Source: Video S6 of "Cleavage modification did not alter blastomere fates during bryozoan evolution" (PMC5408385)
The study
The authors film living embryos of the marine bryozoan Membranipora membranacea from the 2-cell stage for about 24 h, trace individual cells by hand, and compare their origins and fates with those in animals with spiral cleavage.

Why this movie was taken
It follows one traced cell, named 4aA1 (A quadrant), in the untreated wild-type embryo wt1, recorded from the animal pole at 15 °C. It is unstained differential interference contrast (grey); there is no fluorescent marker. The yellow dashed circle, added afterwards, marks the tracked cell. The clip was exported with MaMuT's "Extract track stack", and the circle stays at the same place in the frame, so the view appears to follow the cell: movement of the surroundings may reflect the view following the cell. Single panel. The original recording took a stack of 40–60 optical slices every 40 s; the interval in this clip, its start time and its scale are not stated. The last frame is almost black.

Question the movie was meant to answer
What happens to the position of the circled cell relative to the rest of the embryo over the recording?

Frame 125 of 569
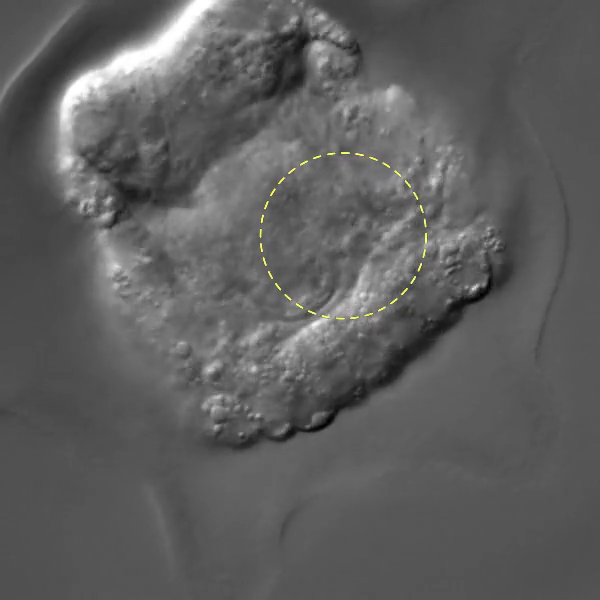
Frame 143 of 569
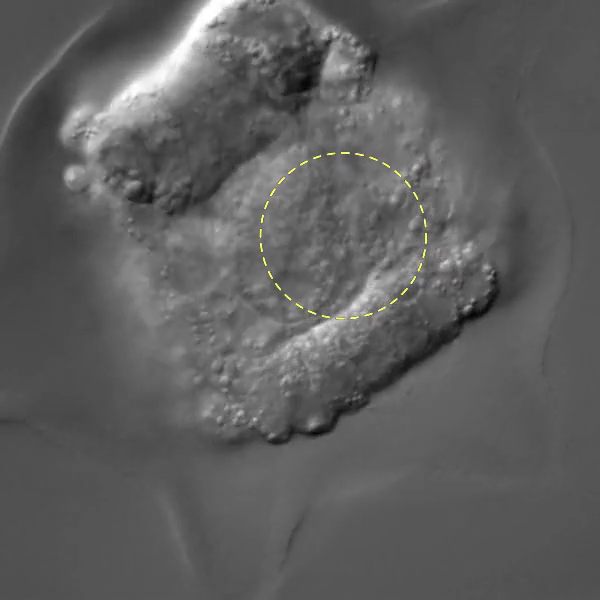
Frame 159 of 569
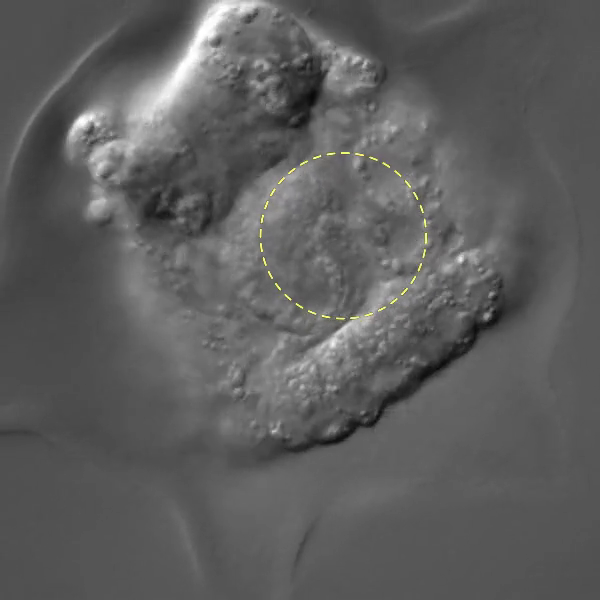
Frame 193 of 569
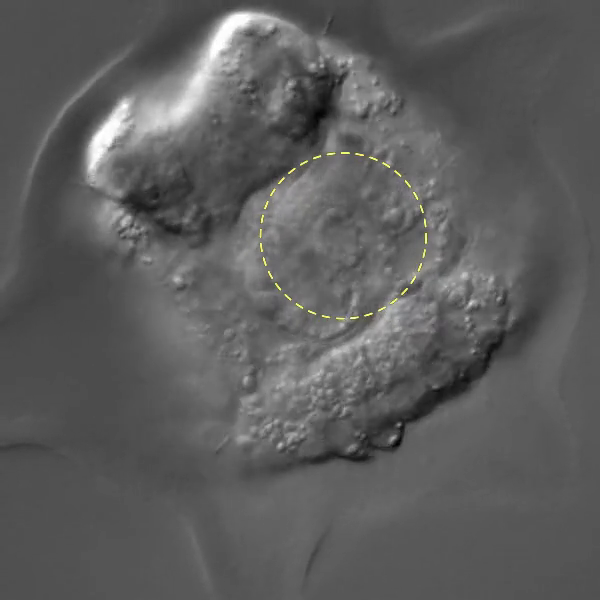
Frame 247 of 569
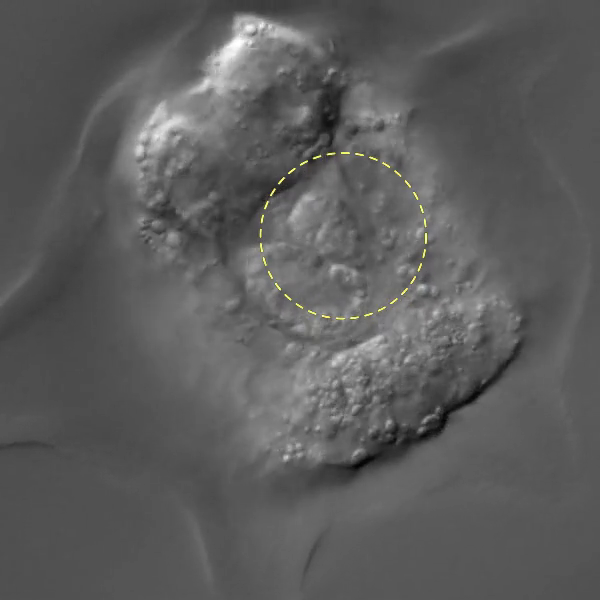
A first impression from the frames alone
One inner cell relocates past its neighbours between two layers that barely separate. The frames show the sheet receding from 4aA1 and the slab coming nearer (compare 125, 159, 285 and 329). The notes' comparison with the whole-embryo recording has 4aA1 passing a B-quadrant inner neighbour while slab-to-sheet distance grows only slightly. Tissue stretch alone would not change neighbours, so this is individual relocation by crawling, intercalation or local pushing (inference). A fourth-tier A-quadrant cell doing this fits a mesoderm-like migratory fate, but fate is not shown here.

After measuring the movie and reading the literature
A larval muscle-lineage cell outpaces its inner neighbours
In one living bryozoan embryo, one inner cell near the future swimming band moves up towards the future apical sense organ, gaining about twice as much ground as any of the five inner neighbours that could be followed; the authors had already reported this migration.

During elongation of this bryozoan embryo the apical disc (the 'slab') and the corona (the granular 'sheet') draw apart and the embryo tips into frontal view. The circled cell, 4aA1, starts close to the corona and ends near the apical disc. Does it move by itself, or is it carried? The decisive test, 3D tracks corrected for tilt, could not be run. What follows is one cell in one embryo, in projection.

In the main movie the distance from circle to corona rises from 29 to 151 px between frames 125 and 337, and that to the apical disc falls from 109 to 40 px. The gap grows 40%, more than the first reader's 'barely', but too little to explain these changes.

The control is the authors' Video S4, where traced cells of the same embryo are ringed by quadrant; S6 frame f matches S4 frame about f+1364. I detected and linked the rings. From S4 1489 to 1649, 4aA1 advances a quarter of the gap while six other inner cells move -0.02 to +0.14. By 1701 it has gained 0.50, and five of five neighbours 0.15-0.23. The shared part is probably tipping or elongation (inference). Against an affine fit, 4aA1 is the largest outlier among inner cells in six of six windows from 1489 on and ordinary before. It moves onto the line between two inner B-quadrant cells, which part from 80 to 108 px, then lies on the other side until 1741.

Some measurements went the other way. In the short window 1541-1597 its plain residual is unremarkable, so the motion comes in episodes. One B cell is also an outlier. 4aA1 clearly overtakes one tracked cell (19) but only draws level with B cell 12, at another depth, and the side change is gone by 1773-1789, where links are less secure.

The observation is confirmed with those limits. Individual relocation is likely (about 80%, leaning partly on the authors' 3D tracking); parallax remains open as a contributor. Crawling, intercalation and pushing are all untested. Its mesodermal fate comes from the paper, not the movie.

The paper states the result outright: 4aA1 migrates from corona level to the apical organ, the only migration the authors could track, and 4aA and 4cA form a muscle pair spanning that distance (Figs 6c, 7, S4). A comparable behaviour is described in a phoronid (PMC3658900). No other movie traces inner cells late enough. What remains new is only the measurement against neighbours; the deposited 3D tracks would settle depth and the right-side counterpart.

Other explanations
1. Tissue stretch alone: about 3%. FOR: the gap grows 40%. AGAINST: uniform stretch leaves fractional position and order unchanged; both change.
2. Parallax from tipping of the embryo, with 4aA1 at a different depth: about 15% as the main cause, and a likely contributor. FOR: five inner cells shift apically together from S4 1649 to 1701 (+0.05 to +0.18); 4aA1 and cell 12 overlap in projection, so depths differ. AGAINST: from 1489 to 1649 4aA1 moves +0.25 while four of six neighbours move 0.03 or less. Not excluded without depth.
3. Passive displacement (neighbours' divisions, opening space, epithelial elongation): about 35% as the mechanism, if the relocation is real. FOR: no protrusions are visible, and cells 20 and 12 separate as 4aA1 enters, which could be cause or consequence. AGAINST: none of the other tracked inner cells gains as much.
4. Error or identity swap in the manual annotation: about 2-5%. FOR: unstained tissue. AGAINST: smooth track (largest step 9 px per four frames) and the only bright A-quadrant ring among the inner cells.
5. Focal-plane change moving the sheet edge in Video S6: may explain part of single readings such as 29 to 78 px between frames 125 and 159, but not the result in focus-stacked S4.

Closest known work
PMC5408385 (source; opened, passages and figures): same cell, embryo and migration; what is left is only the measurement against neighbours. PMC3658900 (opened, passages only): in the phoronid Phoronopsis harmeri, mesodermal cells immigrate from the anterior archenteron wall and pass along the embryo through 'the activity of individual cells and simultaneous cell proliferation', later giving muscles of the preoral lobe that reach the apical plate; similar kind of behaviour, different phylum, no single-cell lineage in the passages read. PMC5764573 (Platynereis 4d lineage) and PMC9923484 (Lottia mesoderm): search results only, not opened. Gruhl's ectodermal delamination in M. membranacea: known to me only through the source paper.

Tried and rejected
Template matching of S6 on S4 gave correlations of only about 0.37-0.43 (one plane against focus-stacked), so it was used for time alignment only. A plain leave-one-out affine residual exaggerates cells at the edge of the group, so studentised residuals were used; I did not rerun the window 1541-1597, which was unremarkable in the plain version. Depth could not be recovered from the overlay. The left-right comparison was dropped because the C cell's identity is unknown. Inner B and D ring links after S4 1701 may swap; nothing later is relied on except the side change to 1741, seen also in a check. 'Barely separate' was not upheld (+40%), and clear axial overtaking of B cell 12 was not upheld by 1701 (0.81 against 0.78, within error).

